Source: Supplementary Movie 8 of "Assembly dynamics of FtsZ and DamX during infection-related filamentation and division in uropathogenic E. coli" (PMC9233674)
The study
The authors infect cultured human bladder epithelial cells with uropathogenic E. coli (strain UTI89), expose them to human urine so that some bacteria grow into long filaments, and film the released filaments under the microscope to study growth and the cell division machinery.

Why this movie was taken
It is a close-up of part of one live filament, shown whole in Supplementary Movie 7, after infection and transfer to an LB agarose pad at 37 °C, conditions in which filaments can return to rod shape. The bacteria carry a plasmid producing FtsZ-mCitrine, a fluorescent version of the division protein FtsZ, used as a marker of the division machinery. Left panel: apparently FtsZ-mCitrine fluorescence (bright on dark). Right panel: apparently the matching bright-field view; the panels are not labelled. The printed clock runs from 0 to 60 min, relative to the first image; 13 frames, so about 5 min apart. Scale bar 2 µm.

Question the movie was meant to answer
Where is FtsZ located along this part of the filament, and how does its distribution behave over time?

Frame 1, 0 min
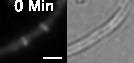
This stretch of uropathogenic *E. coli* filament already carries two FtsZ assemblies but has not begun to pinch at either. FtsZ is a tubulin-like GTPase. In rod-shaped *E. coli*, its short polymers treadmill beneath the inner membrane, held there by FtsA and ZipA, and gather into a Z-ring that recruits the enzymes building the septal wall. The Min system and nucleoid occlusion normally keep the ring away from poles and unsegregated DNA. During infection-related filamentation the cell keeps elongating without dividing, so reversal to rods requires division to resume at sites along its length.

Here FtsZ-mCitrine forms two bands across the filament's width, about 2.5 µm apart, roughly a normal cell length, as expected if placement cues still operate. Each is probably a Z-ring seen edge-on; the lower one looks less even, so it may be less compact or tilted. Fainter signal along the filament between and beyond them is probably unassembled, cytoplasmic FtsZ, the pool that exchanges with the rings. The bright-field outlines run smoothly past both positions, so FtsZ assembly has preceded visible constriction. The next hour tests whether these bands persist, move, dissolve or constrict, and whether new ones form as the filament grows.

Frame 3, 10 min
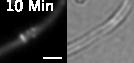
The filament's FtsZ assemblies are unstable and unequal: one consolidates while the other comes apart. By 5 min the band farther from the curve, which had looked the less even, is brighter and more compact, and it holds through 10 min; the band nearer the curve has faded to a diffuse patch and does not return at its old site. That assembly was therefore probably an immature ring, not a committed division site.

By 10 min, FtsZ-mCitrine forms several dim spots across the width, about 1 µm from the surviving band, between the two original positions. These could be polymer clusters starting a new ring, or a loose helix or arc. Half the FtsZ in a ring of rod-shaped *E. coli* is replaced in about 6–9 s (PMC5256927), so dissolution and reassembly fit this interval easily, although 5-min sampling cannot exclude migration of the faded assembly. Sliding of the filament does not explain the change, because the surviving band stays within about 0.1 µm of its place. The outlines show no clear constriction, even at the brighter band.

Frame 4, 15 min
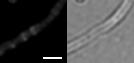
The brighter FtsZ band has now come apart too, and FtsZ is spread among several weak assemblies, so even the compact ring was not yet a committed division site. At 15 min only an uneven, dim band with a spot at one edge remains near its old position. The dim spots about 1 µm away have gathered into a broader band or arc of similar brightness. A new spot sits on the filament's edge about 1.5 µm to the other side, and fainter patches appear toward the curved end.

FtsZ polymers are probably disassembling and re-nucleating from a shared pool, with competing sites and none here yet stable enough to win. In other *E. coli*, cross-linkers such as ZapA help condense loose FtsZ filaments into a coherent ring (PMC12754632). Supplementary Movie 7, the view of the whole filament, shows additional weak assemblies elsewhere along it at the same moment, so the scattering is not confined to this stretch. The whole filament is displayed dimmer, but the band also falls from about four times to about two and a half times the diffuse signal beside it, so overall dimming alone does not explain the loss. The outlines still show no clear constriction.

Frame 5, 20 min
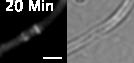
FtsZ has condensed back into a compact band, so the filament can rebuild a ring-like structure within 5 min of losing one. The broad arc seen at 15 min has given way to a bright, narrow band across the full width, about 0.4 µm nearer the curved end, with a faint patch left near the old site. Loose polymers probably bundled laterally there, drawing subunits from neighbouring clusters and the cytoplasmic pool; the isolated edge spot and the patches toward the curve have vanished. A short slide of the arc is also possible.

About 1.5 µm away, the weaker assembly persists as two unequal spots on opposite edges, probably an incomplete ring seen side-on. The recovered brightness argues against bleaching as the main cause of the earlier dimming, though sharper focus may contribute.

The outlines show no clear pinch at the bright band. The altered contrast between the two assemblies could be focus or bending, so constriction remains unproven.

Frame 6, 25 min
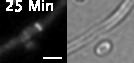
FtsZ is now concentrating at one site: the band rebuilt at 20 min has persisted and become narrower and better defined, while its neighbour has weakened. The faint patch beside the band has also lost definition, so loose polymers have probably joined the ring or returned to the shared pool. Competition for subunits could explain the neighbour's fading to two dim patches, though a focus change would also blur it. Both assemblies sit about 0.3 µm nearer the curved end with their spacing nearly unchanged. The filament's growth probably carried them, rather than the ring migrating: in Supplementary Movie 7, which shows the whole filament, a bright ring about 5 µm further round the curve advances about 0.8 µm in the same interval while one about 7 µm the other way stays put.

A separate short bacterium now lies beside the filament. The weak FtsZ-mCitrine signal off the filament's flank probably belongs to it, if it moved between exposures, and is not a new filament site.

The outlines still lose contrast between the two assemblies, probably where the filament leaves focus, but no pinch appears there or at the ring. The ring has outlasted one interval, but is not yet visibly constricting.

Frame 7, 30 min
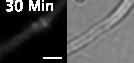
FtsZ has lost its compact ring for a second time, so persistence through 25 min did not mean commitment to division. The single sharp band has given way to a dimmer band across the filament about 0.7 µm nearer the curved end, and a separate weak spot roughly 1 µm behind it. The old neighbour no longer stands out from the diffuse signal along the filament.

Growth probably carried the weakening ring to its new place. In Supplementary Movie 7, the view of the whole filament, a ring further round the curve advances about 1 µm in this interval and one in the other direction stays put, so a site between them should move by about half a micrometre. The ring's polymers probably unbundled along the way, with subunits returning to the cytoplasmic pool or forming the spot behind; band and spot could also be parts of one loose helix or arc. Those two other rings stay bright while this one fades, so bleaching or a display change of the whole frame does not explain the loss, although local defocus may deepen it.

The short bacterium and the off-flank signal have both gone, supporting that signal's assignment to it. The outlines show no clear pinch at either assembly, so FtsZ is still reorganizing without visible division in this stretch.

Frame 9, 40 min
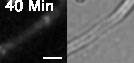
FtsZ keeps changing sites, and assembly now reaches further along the filament without division here. By 35 min it forms two assemblies about 1.1 µm apart near the curve, a pair of spots on opposite edges and a broader, fainter band, plus a new spot about 4 µm away in the stretch that had held only diffuse signal. By 40 min one uneven band lies about midway between the first two, and two weak spots sit at the far end of this stretch, with no distinct spot left at the 35-min site.

The close pair at 35 min is probably the pair seen at 30 min, since its spacing is similar and both members moved about 0.9 µm toward the curve, the distance expected from growth when rings on either side are tracked in the whole-filament view (Supplementary Movie 7). From 35 to 40 min that flow still runs toward the curve. The remaining band is therefore more likely the rear assembly carried forward about 0.6 µm, with the front one dissolved, than a merger, which would need the front one to move back against growth. The far spots are probably newly nucleated: the nearest ring beyond this stretch shifts only about 0.2 µm, too little to carry assemblies into view.

The outlines lose some contrast near the band but do not visibly pinch, so focus or bending could explain it. FtsZ seems to be sampling sites that remain uncommitted.

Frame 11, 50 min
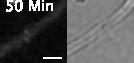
FtsZ again builds compact assemblies and abandons them, then starts another in a stretch that had held only diffuse signal. By 45 min the band near the curve is brighter and tighter, about 0.6 µm further toward the curve, probably the same assembly condensing as growth carries it. The far-end spots have given way to a strong signal at the edge of view, which Supplementary Movie 7, a wider view of the same filament, shows is a band at nearly the same place. By 50 min both are gone, and two faint spots sit on opposite edges about midway between them, roughly 3 µm from each, probably an incomplete ring seen side-on.

The earlier rings' polymers probably disassembled and re-nucleated from the shared pool. A slide does not account for it: rings on either side of this stretch move only about 1.3–1.6 µm, and in opposite directions as the filament lengthens, and neither lost band reappears just outside it in the wider view. Dimming through bleaching or defocus would not create the new pair, and the rings on either side remain bright.

The outlines break up most, beside a dark spot inside the filament, about 1.3 µm from the new pair, so focus or bending fits better than FtsZ-driven constriction. No division is visible in this stretch.

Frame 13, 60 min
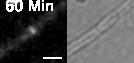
FtsZ has turned the loose pair of spots into a compact ring, which lasts to the end of the movie without completing division. By 55 min a bright band spans the filament's width about 0.8 µm nearer the curved end, and at 60 min it is at nearly the same site. The spots' polymers probably bundled there with subunits from the shared pool, although growth carrying the site along could account for some of the shift.

At 60 min the band stands out less from the diffuse signal, and a faint patch lies about 1.2 µm behind it, perhaps a new cluster or polymers shed from the ring. Altered display contrast, with visibly more grain, or focus may exaggerate this.

The bright-field interior is interrupted at the band, which could hint at early septation. In Supplementary Movie 7 the same filament's outlines were broken at a long-lived ring further round the curve at 50 min, and the cells had parted there by 55 min. But here the outlines show no definite pinch, and a similar break lies where no ring is visible, so septation is unproven. Earlier compact rings in this stretch also lasted one interval and then dissolved. Over this hour, FtsZ repeatedly assembles and dissolves here without visible division, although the filament as a whole divides near both ends, so the division machinery works elsewhere along it.

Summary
In *E. coli*, FtsZ polymers held under the inner membrane bundle into a Z-ring, which recruits the enzymes that build the septum. Here this stretch of filament repeatedly makes ring-like FtsZ assemblies but does not visibly divide. It starts with two bands about 2.5 µm apart. One fades by 5–10 min; the other tightens, then comes apart by 15 min, leaving several weak bands and spots. FtsZ gathers into a compact band at 20 min, which sharpens at 25 min and is lost by 30 min. Weaker assemblies at 35–40 min extend to the far end of this stretch; two are compact at 45 min and gone by 50 min, when a faint pair of edge spots lies between them. A band forms nearby by 55 min and remains at 60 min. Polymers probably unbundle and re-form from a shared pool, faster than any site here matures. Growth stretches the filament and carries assemblies toward the curve, which explains much of the drift between 20 and 45 min, but not the losses or the new sites. Supplementary Movie 7 shows that the same filament divides near both ends during this hour.

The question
FtsZ lies in bands across the filament, in spots on its edges and in looser patches, over a diffuse background. Its distribution is dynamic: assemblies sharpen, fade and reappear elsewhere, typically within one or two 5-min intervals. The movie answers this clearly for location and instability. The frames at 0, 15, 25, 40 and 60 min show the sequence from two bands, to scattered assemblies, one sharp band, separated weak sites and a late band. It answers only partly how assemblies relocate, because sampling is sparse; the wider view separates growth from reassembly in part. It does not show whether any ring here goes on to divide, since no outline definitely pinches.

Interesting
Compact rings dissolve even after sharpening (20–30 min), while in Supplementary Movie 7 a ring further round the curve can be followed from 20 to 50 min and the cells part there by 55 min. Persistence may therefore separate sites that divide from sites that do not. In rods, transient FtsZ assemblies come before a persistent ring and do not recruit FtsN (PMC9426451). DamX, which is raised in UPEC filaments and needed to form them in a flow-chamber infection where a *sulA* mutant still filaments (PMC4981707), may delay maturation. I am confident of the loss, unsure of the cause. Imaging FtsZ with FtsN and DamX every few seconds would test it.

Strong bands often coincide with weak neighbours (25 and 60 min), suggesting competition for limited FtsZ, but two compact bands coexist at 45 min. My confidence is low, because focus, bleaching and display scaling affect brightness. Volumetric imaging with total FtsZ quantified, plus titrated expression of untagged FtsZ, would test it; the plasmid copy itself may alter ring stability.

At 60 min the bright-field interior is interrupted at two sites about 2.5 µm apart, one at the band and one without a clear ring. These could be early septa, gaps between nucleoids, or bending and focus effects; confidence is low. Membrane, DNA and new-cell-wall labels, with longer filming, would distinguish them.

